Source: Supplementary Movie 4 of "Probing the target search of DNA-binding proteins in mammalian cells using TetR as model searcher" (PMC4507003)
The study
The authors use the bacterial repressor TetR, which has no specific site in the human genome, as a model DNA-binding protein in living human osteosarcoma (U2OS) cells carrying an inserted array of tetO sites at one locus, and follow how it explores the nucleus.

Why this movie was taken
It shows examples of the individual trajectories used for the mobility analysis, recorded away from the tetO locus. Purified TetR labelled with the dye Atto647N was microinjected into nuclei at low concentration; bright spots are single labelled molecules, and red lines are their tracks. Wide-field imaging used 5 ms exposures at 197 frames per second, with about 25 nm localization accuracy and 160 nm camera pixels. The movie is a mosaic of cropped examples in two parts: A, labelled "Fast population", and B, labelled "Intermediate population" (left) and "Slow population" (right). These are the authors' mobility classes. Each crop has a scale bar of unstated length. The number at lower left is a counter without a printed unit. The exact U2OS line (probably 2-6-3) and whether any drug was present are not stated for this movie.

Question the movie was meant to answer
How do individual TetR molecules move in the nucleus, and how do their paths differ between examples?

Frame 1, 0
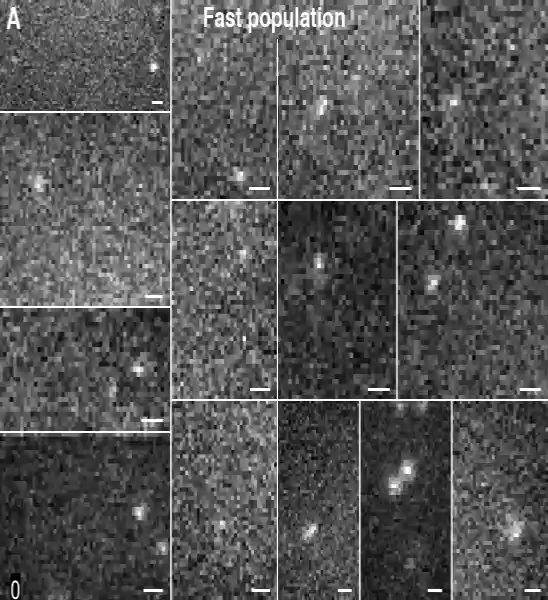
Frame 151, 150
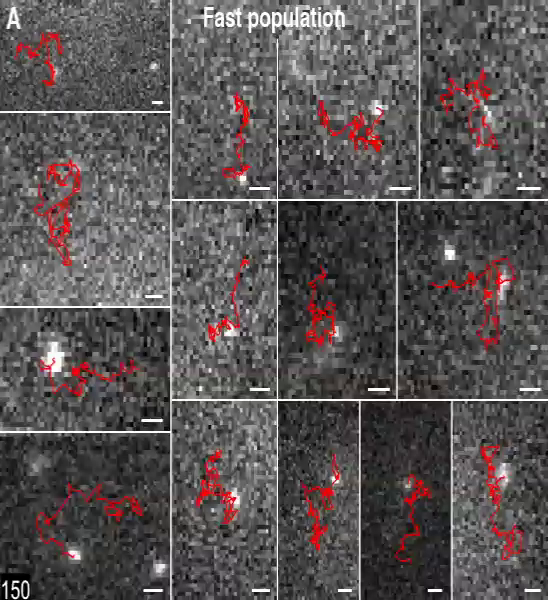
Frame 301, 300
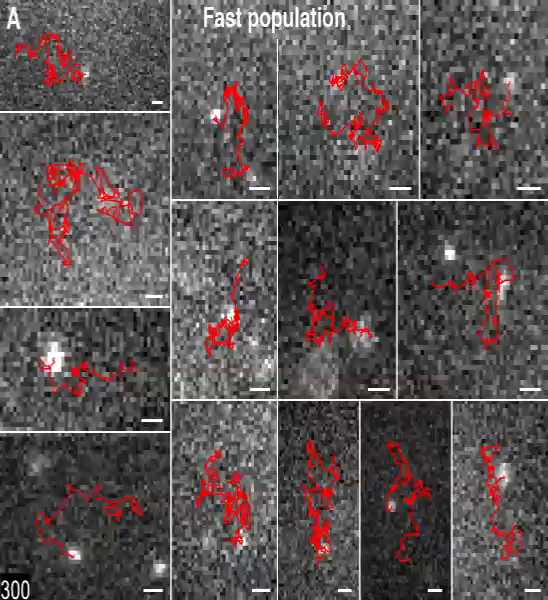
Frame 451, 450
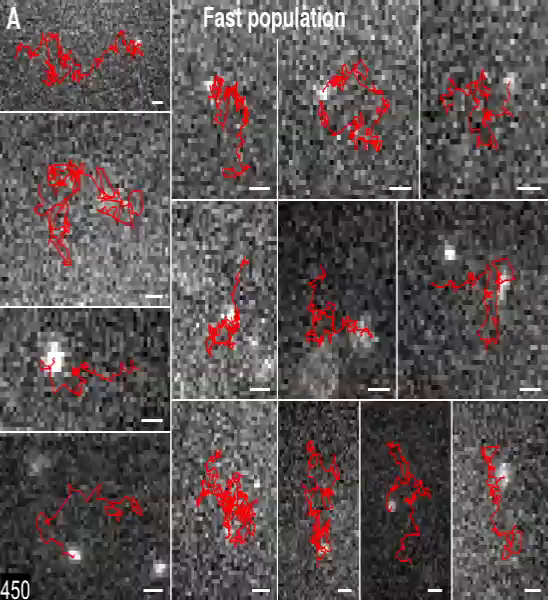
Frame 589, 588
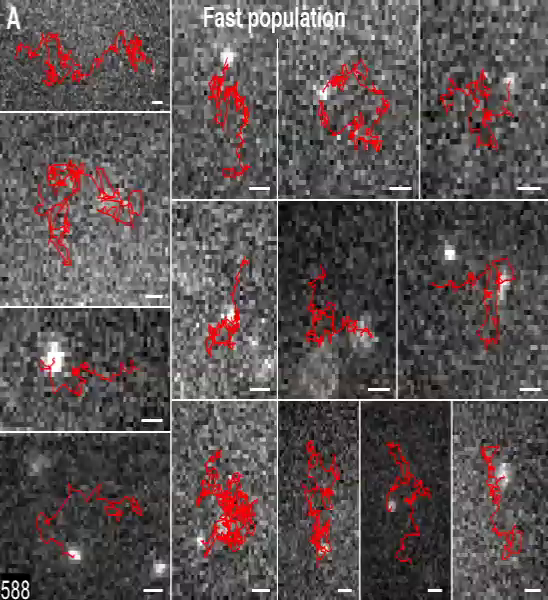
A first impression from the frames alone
One TetR recording is displayed as both fast and intermediate. Frames: the same path, spot and background noise appear in both panels: a crossing of about 2 µm, then local jitter, then a sideways and upward departure. Inference: the track may switch mobility, so its average sits near a class boundary, or the classes may be assigned to segments or steps instead of whole molecules. A mosaic layout slip is also possible. In any case, the examples are not fully separate molecules.

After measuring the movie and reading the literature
One molecule shown twice under two speed labels
A film meant to show examples of fast and intermediate-speed protein molecules contains the same recording in both groups, and its measured speed fits the intermediate group better, so the fast label is probably, though not certainly, a mistake in assembling the film.

What could not be tested comes first: only the authors' trajectory list could show whether the double label was intended.

What is seen is firm. One of 23 mobile examples in Movie 4 is shown twice. The elongated track in the top row of the fast block and the bottom-centre track of the intermediate block share the same camera noise, r = 0.97-0.98 in 300 of 300 frame pairs, about 244 of them before the recording freezes; shifted in time, the match falls to about 0.05. No other pair of mobile panels matched convincingly, though only first frames were compared.

What does the label mean for TetR? The mosaic is stretched vertically by 1.46. Corrected, the molecule crosses 2.2 um in counts 20-100, lingers, then departs, with an overall diffusion coefficient near 0.75 um2/s. Tracked with one method, it is the slowest of 14 fast examples, whose other members have a median of 3.1, and sits in the middle of the intermediate ones, median 0.75. The paper gives each trajectory one value, with class centres near 8 and 1. A layout slip is the best account, about 70%, and it is inferred. Against it, 3 of the other 13 fast examples fall within the intermediate range and 6 of 13 lie below about 2.5 um2/s, so the labels may be loose, or my tracker may read fast molecules low.

Whether the molecule changes mobility is a separate question. The first reader's test came out against it: the crossing is only 1.44 times faster than the local phase, within what constant diffusion produces, and the fastest stretch is not extreme either. Yet mobility over the whole track varies more than in any of 5,000 constant-diffusion simulations. Tracking error beyond 25 nm was not modelled and could contribute.

This variation is already plotted. Supplementary Fig. 3, basal condition, appears by shape, aspect and duration to show the same track, with running values from about 0.03 to 9 um2/s and no detected binding. The text reports switching to much slower motion in about half of long tracks, and p53 is described as alternating between faster and slower diffusion (PMC10575952).

What remains new is a bookkeeping fact: these two examples are not independent molecules. The population fractions rest on 682 basal trajectories; whether the duplicate entered that count is unknown, but one track would hardly change it. Distances should not be read from this movie without correcting the stretch.

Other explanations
(1) Soft labels: fast and intermediate examples were chosen without a strict cut, so one track could be used for both (about 20%). For: the 3-of-13 and 6-of-13 overlap above. Against: this track lies near the intermediate centre, not midway.
(2) Labels belong to segments or steps (about 5%). For: the paper's running DInst along this track varies from log -1.48 to 0.95. Against: both panels show the full recording, and Methods describe one value per trajectory.
(3) Other or unknown (about 5%). Two molecules with similar paths is excluded by matching background noise.
(4) Mobility change within the track, a separate question, compatible with any of these (about 65%; 1 of 1 track tested). Came out against: the specific prediction, crossing faster than the local phase, gave 1.44-fold, inside the constant-D range 0.45-2.07, one-sided p 0.17; the sliding peak 2.07 is below the null 95th percentile 2.15. For: spread of log sliding MSD 0.226 against null 95th 0.170, 0 of 5,000 simulations as large; nearby aspect values gave p 0.0003-0.0007. A synthetic switching track was detected in 99% of runs. The paper's peaks of 8-9 um2/s, read by eye, are rare under constant D 1.0-1.3 (p 0.003-0.008 for a peak of 7.9 or more). Not tested: how far tracker error alone raises this spread, since the null added 25 nm Gaussian noise only; or whether other examples show it.

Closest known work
Nearest: PMC4507003 (the source, opened). It plots what appears to be the same track with running DInst and reports that about 50% of trajectories longer than 0.5 s switch from fast or intermediate to much slower motion. Left as new: only that this recording carries two class labels in Movie 4. PMC10575952 (opened, passages): p53 alternates between fast and slower compact diffusion; other protein, with DNA-density maps. PMC4095940 (opened, passages): c-Myc and P-TEFb in U2OS nuclei, with simulated fast/slow switching; other proteins. PMC4608688 (not opened, abstract in search only): Bayesian test for two-state diffusion in single tracks, membrane LFA-1.

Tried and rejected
First tracker left the drawn path; replaced by one restricted to it. D values without aspect correction (a check at 1.0) rejected because of the 1.46x stretch. The crossing-versus-local contrast failed against simulation. The first all-panel run crashed on a short panel; repeated in a check. First correlation script ran out of memory. My earlier 85% for the slip was lowered after counting the fast panels that overlap the intermediate ones.

